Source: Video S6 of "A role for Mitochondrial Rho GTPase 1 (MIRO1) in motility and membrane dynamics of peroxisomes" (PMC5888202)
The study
MIRO1 is a GTPase known from the mitochondrial outer membrane, where it helps link mitochondria to the microtubule motors kinesin and dynein. The authors exchanged its tail for a PEX26/ALDP fragment so that it is targeted to peroxisomes (Myc-MIRO1-Pex), expressed it in several cell types, and tracked peroxisomes by live imaging.

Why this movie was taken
It is the Myc-MIRO1-Pex example for skin fibroblasts from a patient lacking PEX5, a protein needed to import enzymes into peroxisomes; a separate movie shows the control without it. One cell is shown in a single panel. Green is EGFP-ACBD5 TMD-T, a peroxisomal membrane marker; Myc-MIRO1-Pex itself is not fluorescent. Spinning disk microscopy at 37°C; stacks of 9 planes (0.5 µm, 100 ms exposure per plane) taken in a continuous stream; 250 frames, played at 10× speed. The exact frame interval is not stated and no clock is printed. Scale bar 20 µm.

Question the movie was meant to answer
What do peroxisomes look like and how do they behave over time in a PEX5-deficient cell expressing peroxisome-targeted MIRO1?

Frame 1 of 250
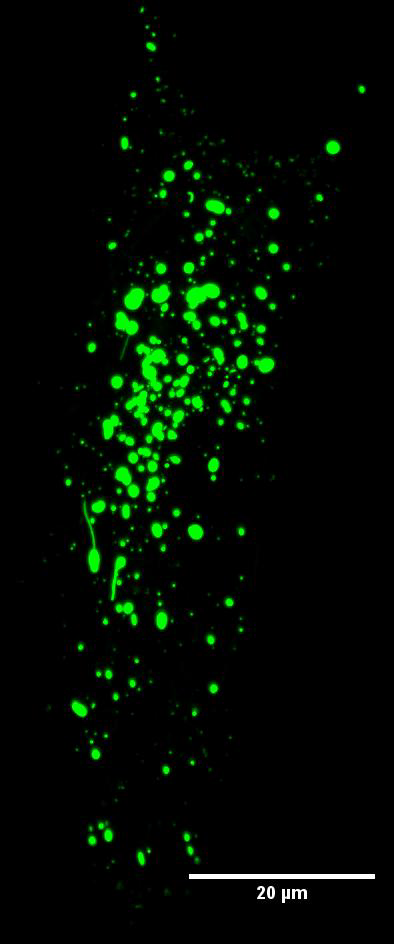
The peroxisomes of this patient fibroblast lack PEX5, the receptor that carries most matrix enzymes into them. They should therefore be largely empty membrane shells, but still able to take up membrane proteins, because PEX19 and PEX3 handle those separately. That is why the ACBD5 tail marker can label them. In other work, such import-deficient peroxisomes are often fewer and larger than normal (PMC9221819). Mammalian peroxisomes travel along microtubules on kinesin and dynein, and they multiply by extending a membrane tubule that constricts and divides. MIRO1 placed on their surface should strengthen motor coupling, so the experiment asks whether added pull moves, stretches or multiplies these organelles.

At the start, the population is very uneven. Rounded bodies up to about 2 µm across (saturation may exaggerate this) crowd the middle of the cell, while many tiny puncta reach its far ends. Three peroxisomes carry thin tubules of roughly 2.5–5.5 µm; the longest ends in a swollen body, as if membrane were being drawn from a round reservoir. The tubules lie roughly along the cell's long axis, where microtubules probably run, which fits motor pulling. One frame cannot show whether they are growing or retracting, and touching bodies may be overlapping rather than joined.

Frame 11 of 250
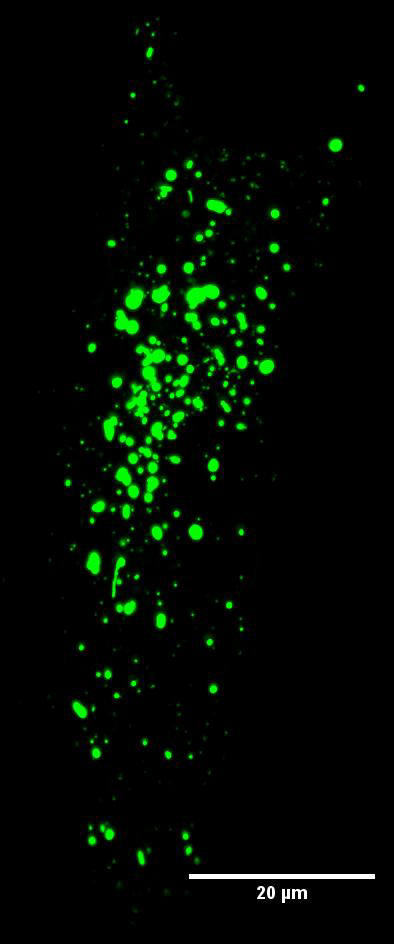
The longest tubule collapses back into its parent peroxisome in two steps: over half of its roughly 5.5 µm is gone by frame 2, the tip then pauses for one frame beside a small peroxisome, and the rest is gone by frame 4. The body loses its tapered end and becomes plumper, so the membrane was probably reabsorbed rather than cut off. Such speed suggests that a motor let go of the tip and membrane tension pulled the tube in; a brief second hold could explain the pause. The fainter tubule at the flank of the central cluster is also gone by frame 2, though it may have left focus. The third persists, perhaps because its tip is still held, so these extensions need not lead to division.

Meanwhile, one elongated peroxisome leaves the upper cell edge and travels about 6 µm inward, its long axis turning along its path, and stops against a smaller neighbour. This looks like motor transport, possibly by dynein, but microtubule polarity is not visible. Just below the lasting tubule, a shorter rod-shaped peroxisome shifts over 1 µm by frame 5 and settles over a touching pair. Nearly all the other large peroxisomes stay in place, so MIRO1 has not set the whole population moving.

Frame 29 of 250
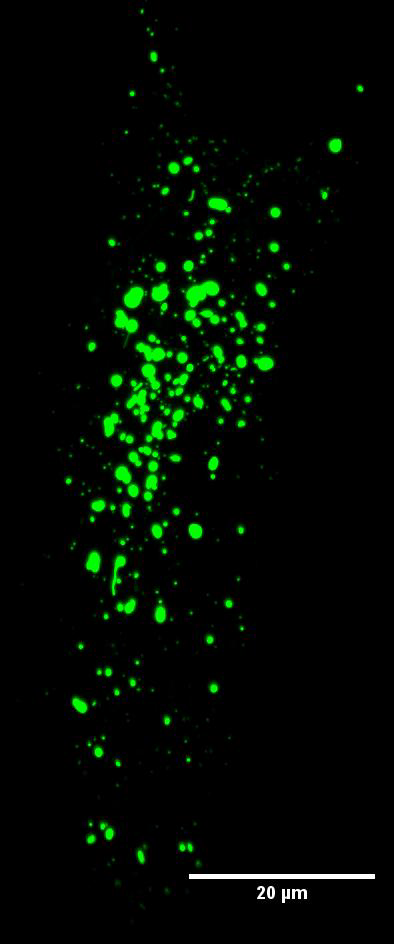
The stop noted earlier was only a pause: the travelling peroxisome leaves its neighbour by frame 14 and resumes directed transport, covering roughly 18 µm into the central cluster. It advances about 2–4 µm between successive views, elongated along its path for much of the run, then turns sideways among the clustered bodies by frame 29. The bends suggest changes of microtubule track. Its inward course fits dynein, though the motor is unidentified. It overlaps a large peroxisome at frame 17 but is separate by frame 20, so contact led to neither stable tethering nor fusion.

The peroxisome lower in the cell that recoiled at the start is pulled out again in the same direction. Its new tubule appears at frame 18, reaches about 2.5 µm at frame 20 and is gone by frame 22, so recoil did not end the pulling; one lasting microtubule may guide both extensions. The round body on the cluster's flank likewise puts out a fresh stub by frame 29, along the line of its first tubule. The neighbouring long-lived tubule persists, so extensions differ greatly in stability. Most large peroxisomes barely move; probably they are tethered, or lack enough engaged motors.

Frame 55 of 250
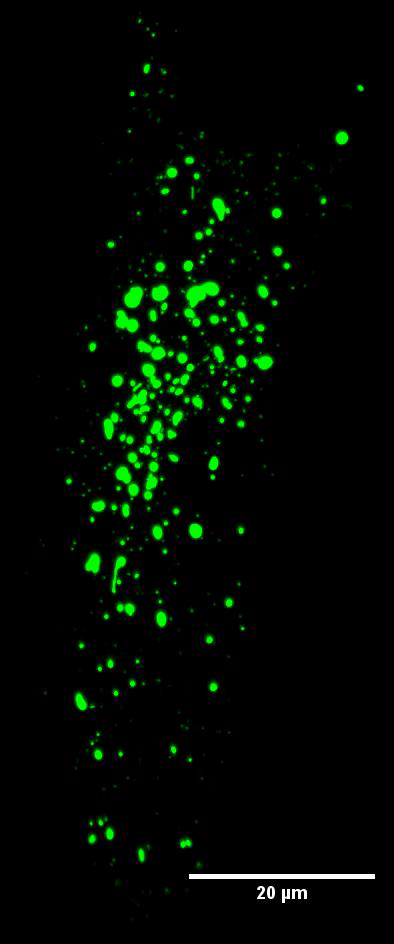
A large peroxisome above the central cluster goes through a complete cycle of tubule extension and recoil. Its body, lying crosswise until frame 42, has swung round by frame 46 to point along a new tubule of about 2 µm, which reaches roughly 5 µm on a curved path by frame 51. By frame 55 the tubule is gone, and the body, still tapered toward its former base, has hardly shifted. A motor probably drew membrane along a bent microtubule, pulling hard enough to turn the body but not to carry it off. The taper suggests the membrane was reabsorbed, and no new peroxisome is clearly left behind, so division is unlikely.

The round body on the cluster's flank completes a similar cycle sooner: its stub lengthens frame by frame to about 2.5 µm at frame 32, shortens at 33 and is gone by 34. Stepwise growth followed by quick loss again looks like motor pulling and release. The travelling peroxisome was not yet at its destination: it crosses another 6 µm or so of the cluster, mostly by frame 33, then settles beneath two large bodies. The long-lived tubule lower in the cell persists, and most large peroxisomes remain in place.

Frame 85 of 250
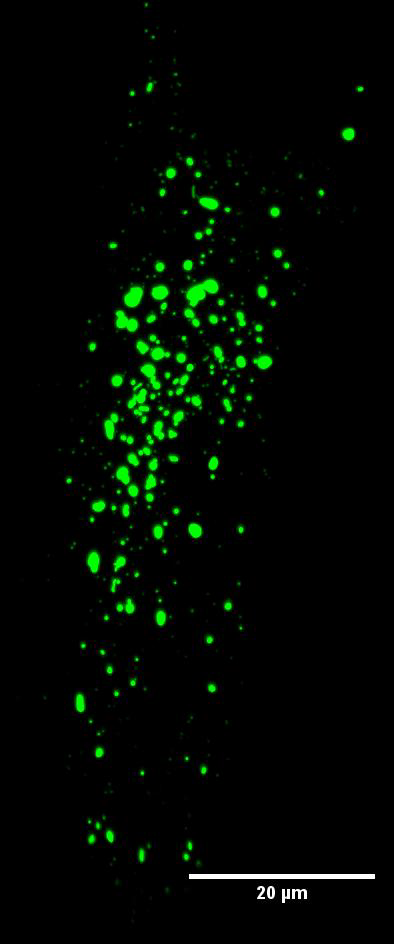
The long-lived tubule lower in the cell is now breaking, the first sign in this movie that an extension may end in division. It is continuous at frame 55, narrows at one point near its parent from about frame 59, and by frame 75 a clear gap separates the rounding parent from a rod-shaped fragment about 2 µm long. The marker falls to background in the gap, so fission is probable, although membrane too thin to detect could still join the pieces. The small body beside the fragment lay next to the tubule from the first frame, so it is not a second product. In other cells, PEX11β shapes such tubules and DRP1 cuts them.

The large peroxisome that recoiled earlier loses its taper by frame 65, supporting reabsorption. Its body then swings crosswise and shifts about 1 µm, returns by frame 75, and swings again by frame 85. A tiny neighbour stays put, alternately overlapped and exposed, so it was not shed by the body. Opposing motors or a tether could explain this rocking.

The round body on the cluster's flank extends again along its former line, to about 1.5 µm at frame 70, and recoils by frame 73. A small peroxisome near the lower end travels about 4 µm outward by frame 70, then partly back by frame 85, so transport can reverse. Most large bodies remain in place.

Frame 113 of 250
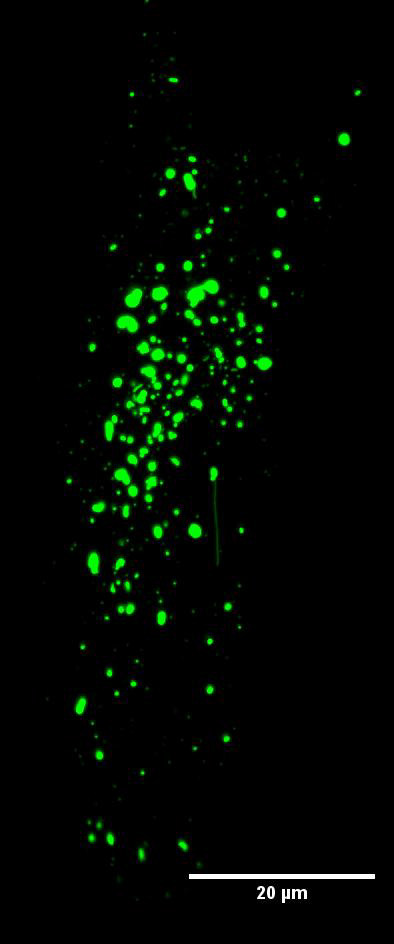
A mid-cell peroxisome now pulls out the longest tubule so far. It starts as a stub at frame 94, reaches about 4 µm by frame 99 and 9–10 µm by frame 113, with most of the growth early. The tubule runs nearly straight along the cell's long axis, while its body shifts about 1 µm the same way and shrinks, whereas a large neighbour hardly changes. A motor is probably drawing membrane from the body along a microtubule, and the slowing may reflect rising tension as the reservoir shrinks.

The rocking peroxisome finally relocates, moving about 3 µm and turning lengthwise by frame 104. It slides over a thin rod-shaped peroxisome that has sat there since the first frames. The rod's free end then sticks out beneath it and resembles a tail, but its position has not changed, so this is probably a stationary neighbour rather than membrane dragged behind.

Lower in the cell, a short rod emerges from the touching pair from frame 84 and separates at about frame 101, coming to rest some 2.5 µm away. A similar rod settled over this pair at the start, so departure of a parked peroxisome is at least as likely as division. The fragment of the broken tubule remains separate, strengthening the case for fission there. Most large bodies remain in place.

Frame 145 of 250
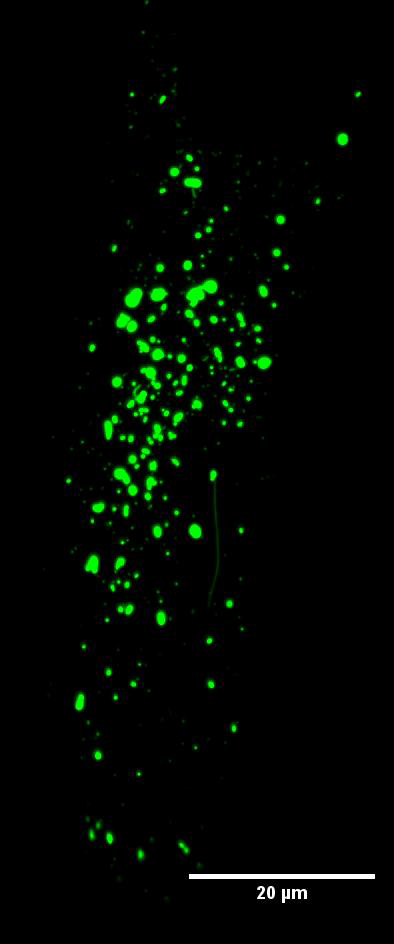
The mid-cell peroxisome keeps spinning out membrane. Its tubule reaches about 14 µm, gaining most of the new length by frame 129 and then slowing to a creep. The parent barely moves, but its outline loses roughly a quarter to a third of its area over this interval while a large neighbour loses only a few per cent, so the shrinkage is not just marker fading. The body is probably supplying the tubule's membrane, and a limited supply with rising tension would oppose the motors. The newest stretch bends inward, so the tip probably follows a curved or different microtubule. The tubule shows no clear beads or gaps, so elongation alone has not led to division.

The relocated peroxisome swings crosswise again between frames 134 and 145. The thin rod beneath it stays where it was, so the larger body is turning over or beside a stationary neighbour; contact between the two could serve as a pivot, but they may only overlap. Near the upper end, a small peroxisome moves about 1.5 µm inward by frame 129, back by frame 134, then inward again, as expected if opposing motors compete.

Two large bodies in the cluster become more distinct; they may have been touching rather than dividing. Most others stay in place.

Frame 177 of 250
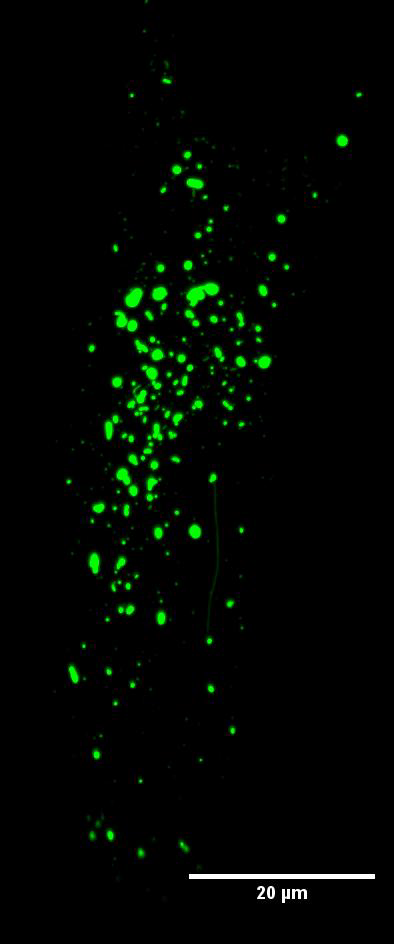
The mid-cell peroxisome is still feeding membrane into its tubule, which gains about 3 µm to reach roughly 17 µm at a slow pace. The motors have therefore not stalled, and tension has not yet halted growth as the earlier slowing might have suggested; lipid transferred from the ER, proposed elsewhere for such protrusions (PMC9221819), could also help sustain it. Its tip now almost meets a small peroxisome. That neighbour has not moved and lay ahead of the tip throughout, so it was not leading the tubule or shed from it, and true contact is unproven.

The round body on the cluster's flank is pulled out along its old line again. Its tubule grows from frame 157 to about 3.5 µm at frame 162, just reaching a smaller round peroxisome below, and is gone by frame 164. Slow growth and loss within two frames repeat the pattern of pulling and release, and the shared line suggests a lasting track.

A large peroxisome at the lower cell edge, previously still, is pulled into motion. It tilts by frame 161, turns along its path and moves about 3 µm inward by frame 172, with a thin strand reaching ahead. By frame 177 the strand is gone and the body has slipped back under 1 µm, suggesting that the leading motors lost their grip.

The small peroxisome near the upper end reverses again, moving about 2 µm outward before pausing from frame 161, which supports competing motors. Most large bodies remain in place.

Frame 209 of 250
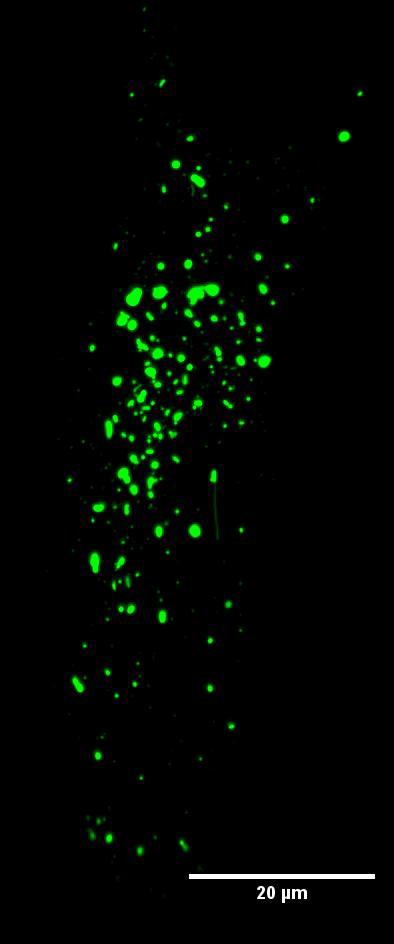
The mid-cell peroxisome finally takes its long tubule back. Still near 17 µm at frame 200, the tubule has stopped gaining length beside its small neighbour, then loses about half its length in three frames, to roughly 8.5 µm by frame 203, and shortens more slowly to about 6.5 µm by frame 209. After tens of frames of extension, this abrupt loss fits a tip motor or anchor letting go and membrane tension reeling the tube in. The parent body regains area and becomes elongated along the tubule, and no new puncta line the vacated path, favouring reabsorption over fission. The neighbour stays put, so if it ever held the tip, that hold was not permanent. Why recoil slows is unclear; falling tension or remaining microtubule attachments are possible.

The rocking peroxisome swings steeply lengthwise by frame 198, crosswise by frame 204 and partly back, while the thin rod beneath it stays in place, so the body turns about a site near a stationary neighbour without being carried off. The lower-edge peroxisome slips another 1 µm or so outward, mostly early, extending its backslide. One small peroxisome drifts nearly 2 µm toward the upper end; most large bodies remain in place.

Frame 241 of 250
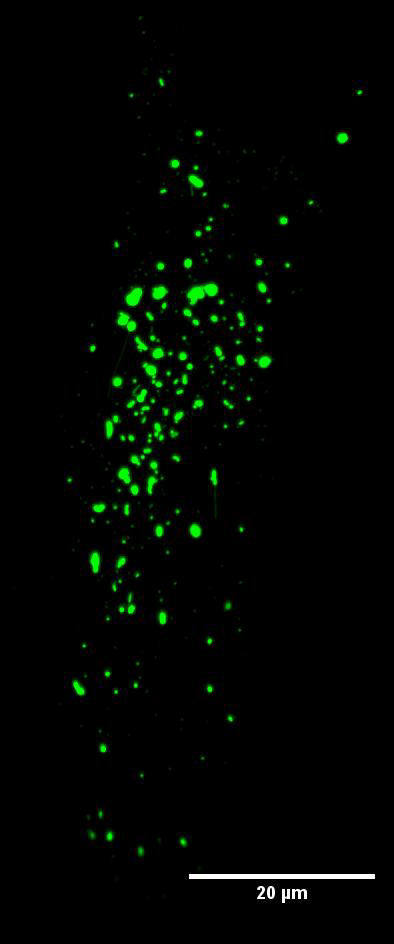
The mid-cell peroxisome continues to draw its tubule home, but ever more slowly: about 6 µm remains at frame 209, just over 4 µm by frame 220, and about 3.5 µm from frame 230 onward. With its body still elongated toward the tubule, reabsorption seems incomplete rather than replaced by fission, and no new puncta appear along the vacated path. A near-stop fits falling tension balanced by remaining motors or microtubule attachments.

The round body on the cluster's flank is pulled out once more along the line of its earlier extensions. A very faint tubule leaves it at frame 228, grows downward to about 3.5 µm and reaches the smaller round peroxisome by frame 234. It pauses there until about frame 238, then passes it and measures 6–7 µm by frame 241. The upper body therefore supplies the membrane, and this extension has outlasted and outgrown the earlier ones, as expected if the tip keeps its grip for longer.

The thin rod beneath the formerly rocking peroxisome stays put while the body turns only slightly. Lower in the cell, the short rod that had left the touching pair moves back to it by frame 238, so separation there was reversible movement. Near the lower end, one small peroxisome moves roughly 1 µm inward, mainly after frame 230. Most large bodies remain in place, again suggesting that pulling and tethering differ between individual organelles.

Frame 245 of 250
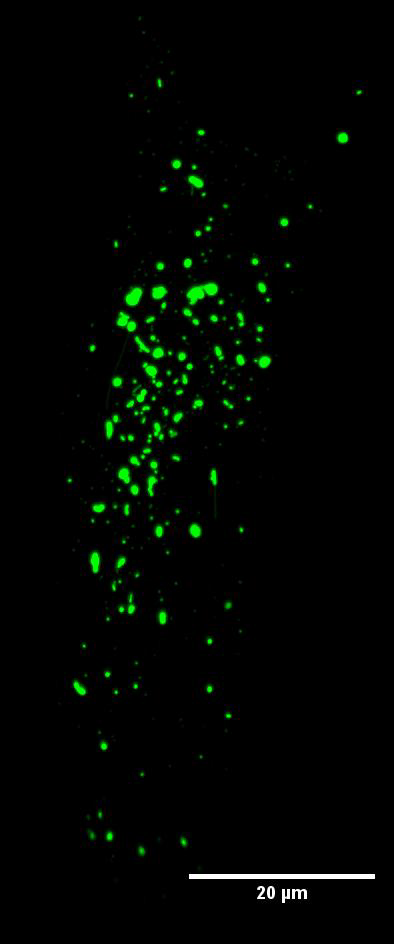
The peroxisome population stays mostly parked over this short interval, but individual organelles still turn on the spot. Beneath the large upper bodies, a small rod-shaped peroxisome swings through nearly a right angle by frame 243 and then holds its new direction, with its centre shifting only slightly. One end was probably caught by a different microtubule or motor while contacts elsewhere stopped it from being carried away; pivoting on a tether would look the same.

The faint tubule along the cluster's flank is still growing. Its tip has passed the smaller round body and advances about 1 µm more toward an elongated peroxisome farther down, to roughly 8 µm in all, so the smaller body is not its end point. Motors at the tip probably still pull membrane from the round body above.

The mid-cell tubule stays near 3.5 µm, supporting a balance between tension and whatever still holds it. The formerly rocking peroxisome also keeps its angle, with the thin rod still beneath it, and no division is evident.

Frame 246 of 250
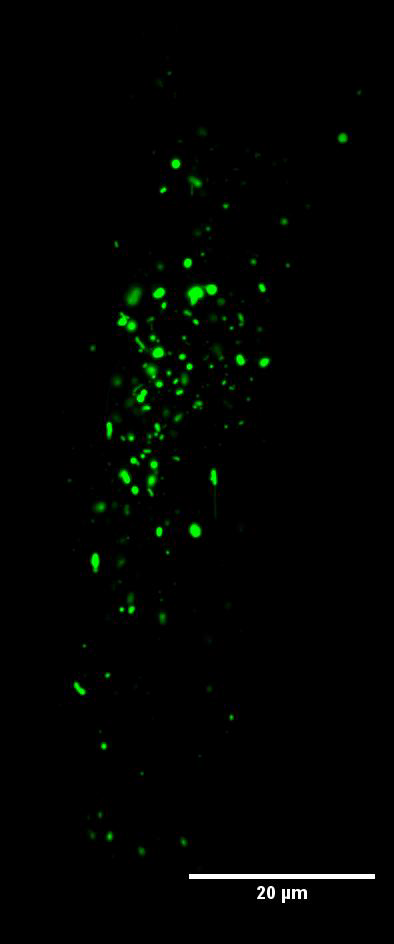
The peroxisome population probably has not changed here. Many bodies dim and blur within a single frame while close neighbours stay sharp and nearly all keep their positions, which is too abrupt and selective for marker loss or organelle breakdown. Most likely this frame combines fewer focal planes, or the focus shifted, so peroxisomes at other depths have dropped out.

That selective fading suggests the cluster is layered. One large upper body dims while the next stays bright, and the elongated peroxisome low on the flank stays sharp while the small body beside it nearly vanishes. Some apparent contacts are therefore probably overlaps at different heights, so proximity alone is weak evidence for tethering or fusion.

The mid-cell tubule remains near 3.5 µm and in focus, so it is still held. The flank tubule is almost lost, but this cannot be read as retraction. The smaller apparent sizes of several large bodies likewise do not show shrinkage.

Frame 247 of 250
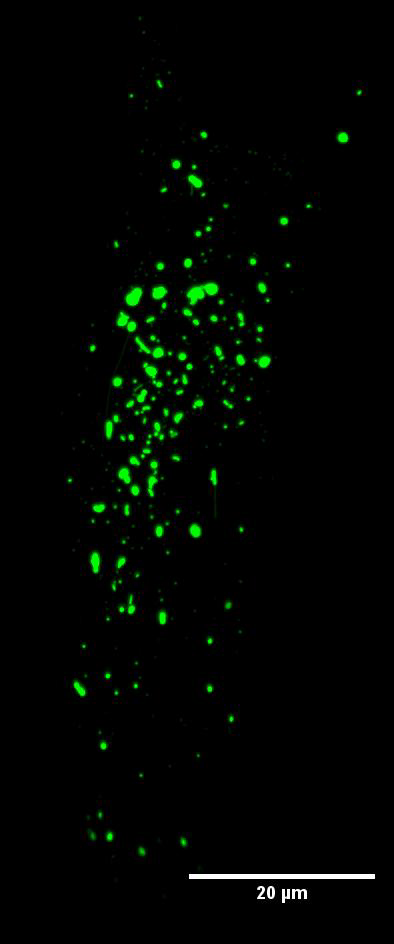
The peroxisomes never lost their membranes or marker: the bodies that dimmed one frame ago return together at nearly their former positions and sizes. Resynthesis or reassembly could not happen that fast, so this confirms incomplete focal sampling in frame 246.

The flank tubule is back too, so it had not retracted. It now traces about 9 µm, from the round peroxisome beneath the large upper bodies that has been extending it, past the smaller round one without visibly displacing it, to the tip of the elongated peroxisome lower down. The tip has therefore kept advancing while focus was lost. A faint lower stretch stayed visible in frame 246 beside the sharp elongated peroxisome, so the tubule probably changes depth along its course. The elongated peroxisome was already in place before the tubule arrived, so it is a body the tip has reached rather than the source of the membrane; whether the two touch or join remains unproven.

The mid-cell tubule holds near 3.5 µm, and no division is evident.

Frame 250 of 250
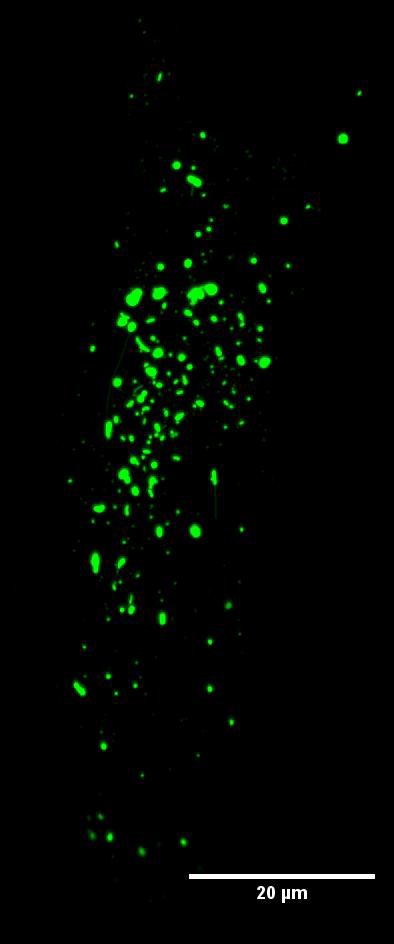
The recording ends with a mostly parked peroxisome population in which single organelles are still being pulled. Near the upper end, a small rod-shaped peroxisome holds its tilt through frame 248, stands upright at frame 249, then leans the opposite way and jumps about 0.7 µm outward by frame 250. Turning before moving suggests that one end engaged a motor or a new microtubule first, though the track is unseen. The rod in the cluster looks more tapered at its free end by frame 250, perhaps as membrane shifts within it. Both the flank tubule and the 3.5 µm mid-cell tubule persist.

Over the whole movie, these import-deficient membranes still supported transport and tubules reaching about 17 µm. The clearest extensions recoiled, and only one probably fragmented, so pulling alone did not reliably cause division here. MIRO1 may strengthen that pulling, but attributing it to MIRO1 requires the control movie.

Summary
Peroxisomes in this PEX5-deficient fibroblast probably lack most matrix enzymes, yet their membranes still carry marker, move and stretch. Motors on microtubules probably pull on them, opposed by membrane tension and tethers; none of these is labelled. Large bodies crowd mid-cell and mostly stay parked throughout. One elongated peroxisome instead travels over 20 µm inward, with pauses (frames 1–33).

Pulling often draws out a tubule. One parent loses its tubule by frame 4 and extends another at frames 18–21; a second extends and recoils within frames 45–54. A round body on the cluster's flank carries a tubule at frame 1, then extends and recoils at frames 28–33, 68–72 and 157–163. It extends again from frame 228, to about 9 µm. A long-lived tubule lower in the cell narrows and breaks, leaving one rod-shaped fragment (frames 59–75), the only probable division. A mid-cell peroxisome spins out a tubule from frame 94, reaching about 17 µm by frame 177. Its body shrinks, then enlarges and elongates as most of the tubule returns after frame 200, as expected for reabsorption. About 3.5 µm remains to the end. Other bodies pivot, relocate or reverse, so each organelle responds separately.

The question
Partly answered. In this cell, peroxisomes are very uneven in size: rounded bodies up to about 2 µm across alongside tiny puncta (frame 1). Most hold position, while a few travel, turn or form thin tubules (frames 1–33, 45–54, 94–250). Tubules usually recoil; one probably fragments, so the movie shows pulling on membranes more clearly than multiplication. In the paper's one control movie of such cells without Myc-MIRO1-Pex, no comparable tubule appears in 125 frames. Shifts over 1 µm within ten frames are about eight times rarer there (0.25% against 2.1% of tracked positions). This supports a MIRO1 effect, as others report (PMC9221819), but the control is dimmer, each condition is one cell, and Myc-MIRO1-Pex is invisible here. Large size may come from PEX5 loss alone. Nine 100 ms planes imply at least 0.9 s per frame, so speeds can only be bounded.

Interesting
1. The mid-cell tubule grows over about 80 frames but loses half its length within three (frames 200–203), then slows and stops. Relative to a large neighbour, its parent's outline loses nearly half its area during growth and regains most afterwards, so much of the membrane is probably borrowed and returned. A tip anchor probably lets go, and remaining attachments resist tension. Confidence is moderate, because the marker saturates and fades. Labelling microtubules and cutting the tip with a laser would test it.

2. The flank body carries a tubule on nearly the same line five times (frames 1, 28–33, 68–72, 157–163 and 228 onward). A lasting microtubule track could guide repeated extension. Confidence is high that the site and line recur, moderate for the track. Microtubule imaging and nocodazole washout could test it.

3. Some bodies rotate repeatedly while barely moving. One relocates at frames 98–104, then swings over a thin rod-shaped peroxisome that never moves and can be mistaken for its tail. A tether, perhaps to the ER, working against motors could explain this. Confidence in pivoting is high, in a tether low. Imaging the ER and depleting ACBD5 or VAPB, which link peroxisomes to it, would test this.

